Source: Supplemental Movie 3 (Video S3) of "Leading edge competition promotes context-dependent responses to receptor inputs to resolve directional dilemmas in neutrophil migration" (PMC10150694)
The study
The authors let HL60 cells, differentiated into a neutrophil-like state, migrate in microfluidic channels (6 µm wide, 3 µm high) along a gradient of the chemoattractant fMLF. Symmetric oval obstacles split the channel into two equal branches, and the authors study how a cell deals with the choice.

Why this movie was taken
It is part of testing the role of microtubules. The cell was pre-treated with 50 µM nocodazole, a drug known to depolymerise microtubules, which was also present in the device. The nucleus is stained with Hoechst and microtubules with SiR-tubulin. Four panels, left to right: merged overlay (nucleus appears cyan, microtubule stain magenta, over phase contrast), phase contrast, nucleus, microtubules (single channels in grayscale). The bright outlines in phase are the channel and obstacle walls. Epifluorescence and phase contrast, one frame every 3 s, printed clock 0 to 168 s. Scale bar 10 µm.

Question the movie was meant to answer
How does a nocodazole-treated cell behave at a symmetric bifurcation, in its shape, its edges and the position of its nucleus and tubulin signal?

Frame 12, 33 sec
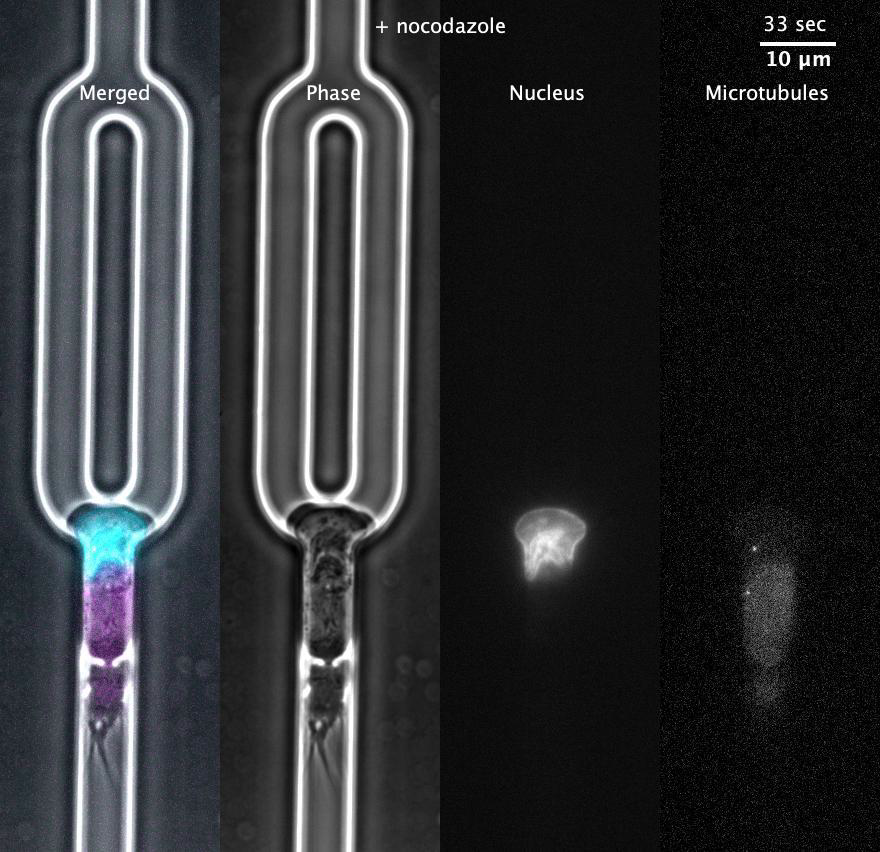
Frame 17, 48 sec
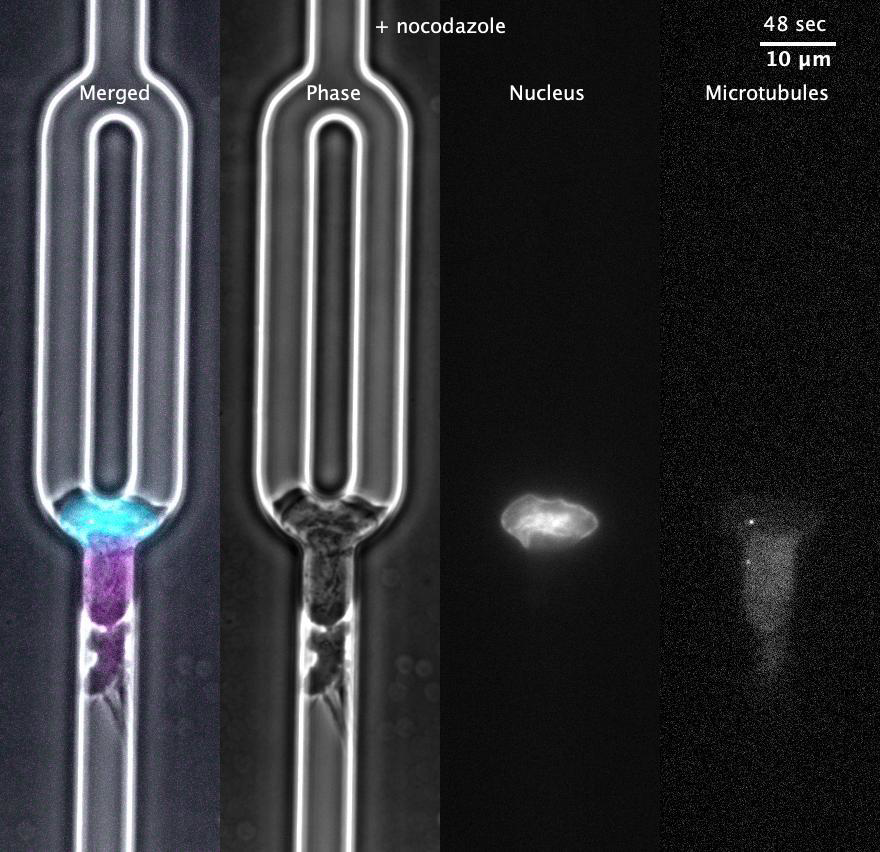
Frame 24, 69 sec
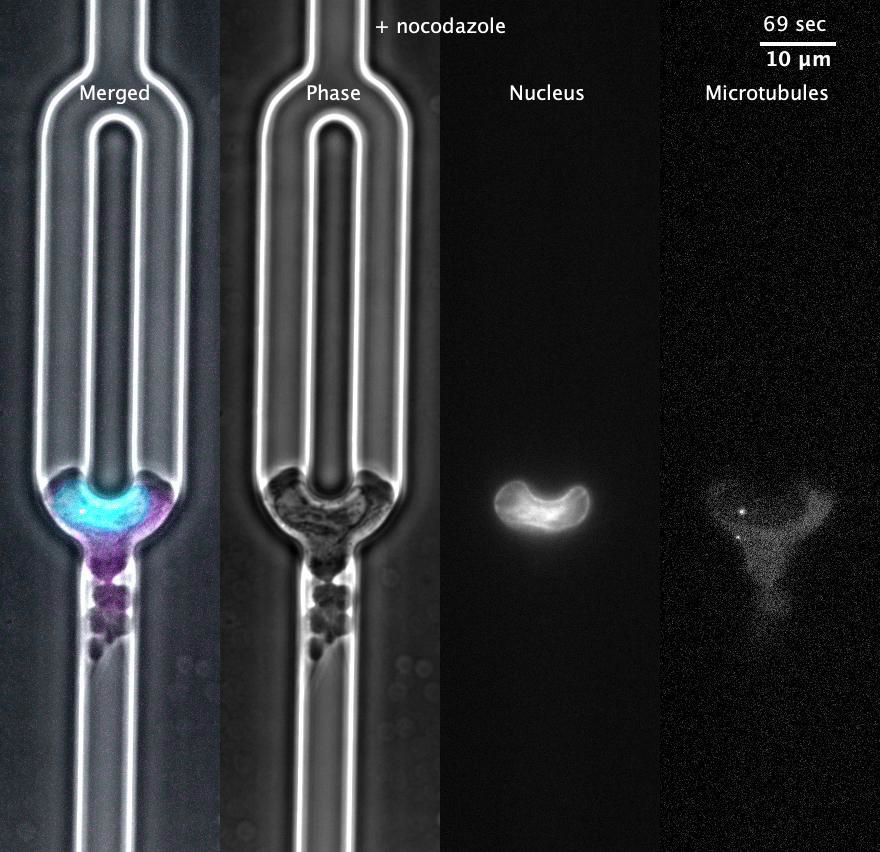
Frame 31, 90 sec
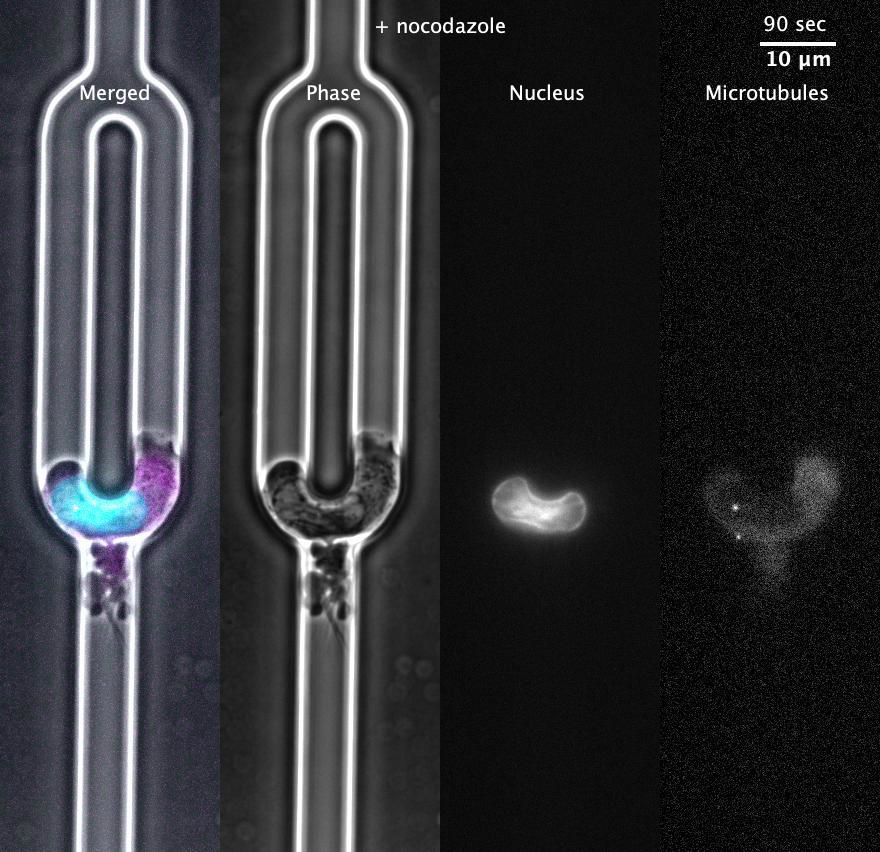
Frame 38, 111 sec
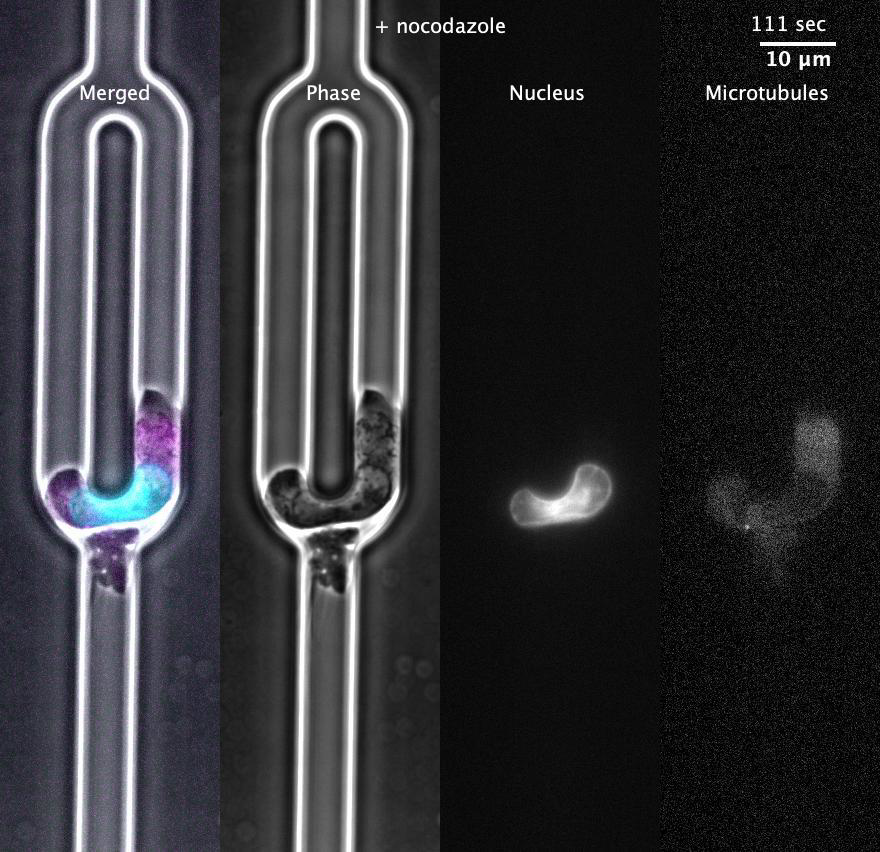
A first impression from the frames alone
Symmetry breaks about when the rear runs out of stem-channel cytoplasm to supply both fronts. While the main body behind the fork is still being drawn out of the stem, both fronts advance together at roughly half the rear's speed. The left front stops at about 75 s as the neck approaches the fork, and the neck arrives by about 84 s, leaving only the beaded tail in the stem (frames). Inference: two fronts may coexist while the emptying stem supplies volume and membrane. Once that reservoir is nearly spent, one arm can grow only if the other stops or gives way, a geometric winner-takes-all that needs no microtubule signal. One cell cannot separate this from coincidence or from competition for polarity factors.

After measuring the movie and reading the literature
Losing front stalls as the cell's rear arrives
When a neutrophil-like cell splits its front at a fork, the losing front stops within about 20 seconds of the back of the cell leaving the entry channel (6 of 6 cells looked at), but sometimes before it and sometimes after, so running out of supply is not shown to force the choice.

What was asked of the idea comes first. If an emptying entry channel forced the choice between two fronts, cells that empty it later should choose later. Six cells show no such relation (Spearman 0.39, p=0.44), though six is too few to settle it. The losing front stopped before the rear arrived in two of six cells and after it in four. In two of those four, S5 and S7, both fronts kept advancing for about 10-18 s with the channel already empty of cell body.

The observation itself is sound. In the nocodazole-treated cell the neck moves at 17-18 µm/min and reaches the fork at 84 s. The left front slows from about 11 to 7 µm/min, stops at 75 s and holds until about 99 s; the right rises from about 10 to 15. Frames are not repeated. But the left front had been slowing since 48 s, and it stopped with the rear at full speed and about 2.5 µm of body still in the channel. The supply was redirected, not exhausted.

What does hold up is simple bookkeeping. Before the choice, the two fronts together advance about as fast as the rear comes in: ratios of 1.0-1.1 in this cell and 1.14, 0.90 and 1.24 in S5, S7 and S9, four of four cells measured. This is expected of a cell that fills its channel and keeps nearly the same area. The winner then speeds up in this cell and S5, briefly in S7, and not in S9. Area grows by about 9-14% near the choice in S7 and S9, so the cell can also stretch.

In all six cells, five without nocodazole, the stall falls between 9 s before and 18 s after rear arrival. Shared timescales could give this: faster cells decide sooner and should empty the channel sooner.

The source paper already shows most of the picture. Its plots give equal then diverging front speeds and late lengthening with little area change, and its model has stretching weaken both fronts. Its images show only a thin tail left by retraction, and its supplement shows this very cell, with no nocodazole effect on timing. Close models exist for competing arms and membrane tension as a brake. I found no plot of emptying against stall.

Conclusion: timing and flow sharing are seen; the cause is untested; the trigger claim is unsupported in these cells. Comparing cells of different length at equal speed in the authors' data would decide it.

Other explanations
Shares of one whole, with 0.55 above.
1. Coincidence of shared timescales (0.25): cells of similar length and speed decide and empty the stem over similar times. For: faster cells decide sooner (Spearman -0.577); decision time 42 +/- 12 s; no scaling across six cells. Against: does not by itself explain the flow balance, which conservation of area does.
2. Literal reader model, emptied reservoir forces the choice (0.08). For: timing within -9 to +18 s in 6 of 6; in S5 both fronts nearly pause at 90-96 s and one resumes as the other withdraws. Against: 2 of 6 stall before arrival; S5 and S7 keep two fronts after emptying; no scaling.
3. Biochemical polarity competition without a mechanical role, flow following passively (0.09). For: gradual left slowdown from 48 s at full supply. Against: paper reports stretching slightly preceding Cdc42 divergence.
4. Nucleus plugging the left arm and sending rear cytoplasm right (0.03). For: by eye, nucleus behind the left tip while tubulin signal passes right from about 66 s (supplied frames). Not measured; in the paper nuclear features predict only late.
Artefact: repeated frames excluded.

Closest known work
Nearest opened: PMC10150694 (source). Same: late divergence, stretching as mediator, fork shapes. Left as new: only the flow-balance numbers (4 cells) and stall-versus-arrival lags (6 cells).
PMC12757058 (passages opened): model and imaging of macrophages and endothelial cells on networks; winner decided by competition between protrusions as seesaw oscillations, a fixed total of inhibitor and arm lengths summing to cell length; cites the source paper. Differs: mesenchymal branched cells; no stem-emptying rule in passages read. It also cites a 2024 Nature Physics single-junction paper, not opened.
PMC4900667 (passages opened): membrane tension as long-range inhibitor limiting secondary fronts in neutrophils; no forks.
PMC7220926 and PMC7265309 (listings only): neutrophils alternating at capillary forks; microtubules and protrusion retraction in dendritic cells.

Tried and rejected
Repeated frames: rejected. Gradient front tracker: failed on halos. Strict exhaustion model: contradicted by constant rear speed through the stall. Scaling test over six cells: no relation found; some times read by eye, contacts partly from the paper's figures, so weak. Faster winner after the stall as a general rule: fails in S9. Moving the mouth line by 8 px shifts arrival by about +/-6 s in S5, -6 to +9 s in S7, 0 s in S9. Front positions in a check after the tip left the tracking window, and noisy values in S1 and S2, were not used. S5 had light stimulation before its choice; S7 and S9 only after.

